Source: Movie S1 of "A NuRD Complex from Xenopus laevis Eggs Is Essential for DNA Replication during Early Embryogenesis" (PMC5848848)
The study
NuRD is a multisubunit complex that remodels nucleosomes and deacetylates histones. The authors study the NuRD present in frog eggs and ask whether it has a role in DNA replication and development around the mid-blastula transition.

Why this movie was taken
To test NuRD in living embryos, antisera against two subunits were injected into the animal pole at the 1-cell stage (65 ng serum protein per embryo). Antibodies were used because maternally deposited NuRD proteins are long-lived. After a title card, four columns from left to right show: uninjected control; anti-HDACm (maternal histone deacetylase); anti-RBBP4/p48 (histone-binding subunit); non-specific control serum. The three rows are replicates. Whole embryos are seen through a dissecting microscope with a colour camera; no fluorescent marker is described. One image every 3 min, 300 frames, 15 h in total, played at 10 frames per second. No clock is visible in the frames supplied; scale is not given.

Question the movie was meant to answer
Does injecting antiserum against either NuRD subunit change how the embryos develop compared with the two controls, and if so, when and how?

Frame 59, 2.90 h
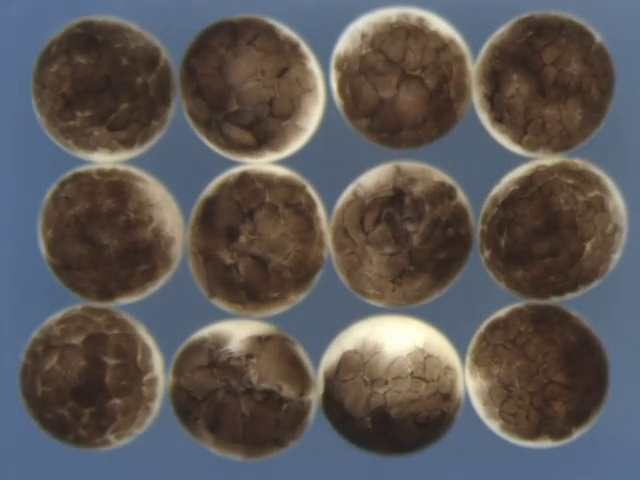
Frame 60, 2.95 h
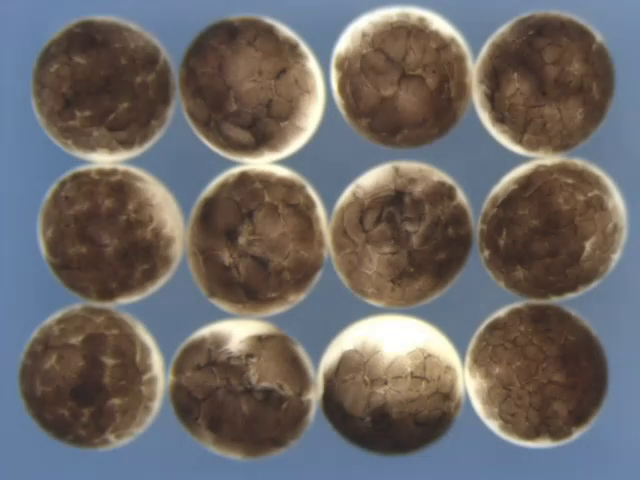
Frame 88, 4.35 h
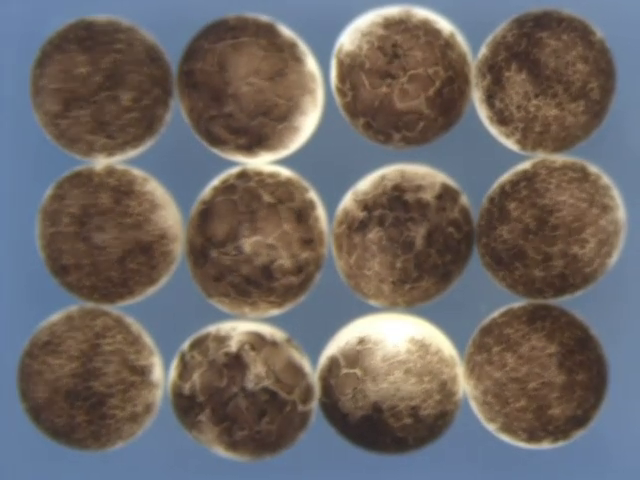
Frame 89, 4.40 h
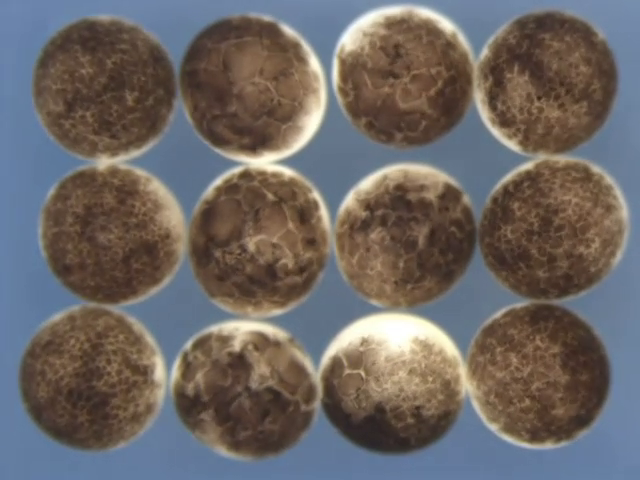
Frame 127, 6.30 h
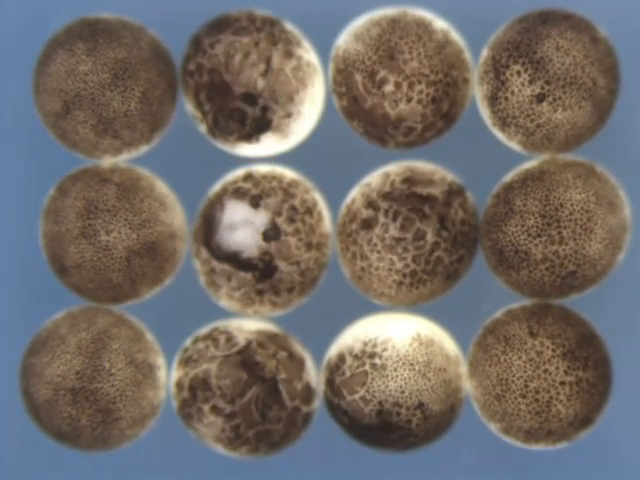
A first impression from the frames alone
A large blastomere appears to split into a cluster of small cells while its equally large neighbour never divides. At 4.25-4.40 h the coarse flank carries adjoining large smooth cells. By 4.70 h several partitions cross the upper one, and by 5.10-5.55 h a patch of small dark cells occupies about its place, while the neighbour stays whole until it contracts after 6.4 h. Many daughters within about 0.5-1 h would be more than one ordinary division gives. The cell may have kept cycling its centrosomes, with or without nuclei, while furrows failed, then cellularised in one burst. The top anti-RBBP4 cap also goes from large polygons at 4.70-5.10 h to a much finer mesh by 5.55-6.00 h. If so, part of the early defect is failed or regressed cytokinesis rather than a stopped cycle, and 'recovery' need not mean replicated DNA, because asters can place furrows around cytoplasm without nuclei. The notes record only resumed division.

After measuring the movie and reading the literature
One stalled frog cell cuts several ways at once
In one of three frog embryos injected with an antiserum against the NuRD subunit RBBP4, a large cell that had shown no new furrow for over an hour was cut by three furrows meeting at one dark spot within about ten minutes; three large neighbours also broke into pieces, but it is not shown that they did so in one step.

What cannot be tested comes first. Neither movie labels nuclei, asters, membranes or DNA, so the cause is inferred. The central timing rests on one cell of four followed, in one of three anti-RBBP4 embryos.

A frog blastomere normally divides in two. In the tilted anti-RBBP4 embryo a few flank cells lag. Cell B, pale and on the right, got its last edge at about 3.2 h and then showed no interior furrow until 4.4 h. A dark spot then formed in its middle. Furrows running up, left and right from it started at frames 91, 92 and 93, and one running down at frame 97. These are medians over 27 settings, with ranges that overlap by a few frames. The same measure inside the giant cell G stayed low. About four pieces lay inside the old outline by 4.9 h. Of about eight clear divisions of similar-sized cells in the three control-serum embryos, none had three furrows from one point.

Cell A, its left neighbour, and G also ended in pieces, G at 6.5 to 8 h, so the claim that G never divides is wrong. They took 0.4 h or more and are blurred, so two quick ordinary rounds would also fit.

Several results go against a strong claim. The limb measure found one of two known ordinary furrows, and two limbs in B had no onset at some settings. Control cells sometimes show no surface furrow for about 0.75 h, so hidden divisions are possible and B's pause is only moderately long. A dark dot also sits in an undivided control cell. Of four spotted anti-HDACm cells, one partly divided, two opened or ruptured, and one stayed whole. Movie S2 gives no clear repeat. No furrow was seen to regress, so 'failed cytokinesis' is not supported directly.

The likeliest reading for B is a cut in three or more directions in one round, perhaps because asters multiplied during the pause. The paper reports large irregular cells and reduced whole-embryo DNA, not this event. Several furrows in one multinucleate cell are known from Dictyostelium, and direct cleavage into three or more cells from cattle zygotes. What remains new is the setting. One caution follows: a review says aphidicolin does not slow early Xenopus cleavage, and zebrafish cells can cleave without nuclei, so large cells need not mean blocked replication, nor fine cells replicated DNA.

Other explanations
1. Fast successive ordinary divisions. About 0.25 for B, about 0.5 for A and G. FOR: B's lower limb comes 0.2 h later; A and G take 0.4 h or more. AGAINST in B: three limbs share one origin with median onsets 1 frame apart.

2. Daughters already formed by divisions inside or parallel to the surface, becoming visible later (about 0.2). FOR: some control cells show no surface furrow for about 0.75 h, so hidden divisions are likely. AGAINST: new dark lines and a pit come first.

3. Cortical contraction or fragmentation of sick cells (about 0.2 for B and A, more for G). FOR: 2 of 4 spotted anti-HDACm cells open or rupture and 1 never divides. AGAINST: A, B and G pieces keep tidy borders for two hours or more.

4. Cells moving in from the fine region (below 0.05): parent outlines persist.

5. Blur or compression (below 0.03): f88 comes before the event.

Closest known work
Nearest: PMC7349700 (opened at passages): one multinucleate Dictyostelium cell cut by several furrows placed between asters, even without a spindle. Same: several furrows in one large cell. Differs: organism, cause, labelled centrosomes. Left as new: the setting only, a paused Xenopus blastomere after anti-RBBP4 serum, timed in one cell.

PMC9528162 (opened at passages): about 35% of cultured bovine zygotes cleave directly into three or more cells, some without nuclei. Differs: zygotes, mostly polyspermy.

PMC7179931 (opened at passages): zebrafish p10umal, cytokinesis goes on while nuclear division fails. Differs: no pause and multi-way cut in the passages read.

PMC5295036 (opened at passages): review; aphidicolin does not slow early Xenopus cleavage. PMC2733083 (opened at passages): Xenopus dissociation and death at MBT; resembles the later death only. PMC3360639 (opened at passages): geminin-depleted Xenopus; no multi-way cleavage in the passages read. PMC2686166: abstract only, zebrafish Aurora B furrow mutant.

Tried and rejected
Ring-profile furrow counting failed. 'Neighbour never divides' is rejected. A regressed furrow in B was looked for over f62-91 and not found. The dark spot as a marker of coming division is rejected: a control cell has one without dividing and most spotted anti-HDACm cells do not divide. A strict 0.5 h control interval is rejected. My earlier wording that all four cells split in one burst is withdrawn. Tracing the other two anti-RBBP4 embryos failed. Ten searches found no report of the event; that is only what the search reached.

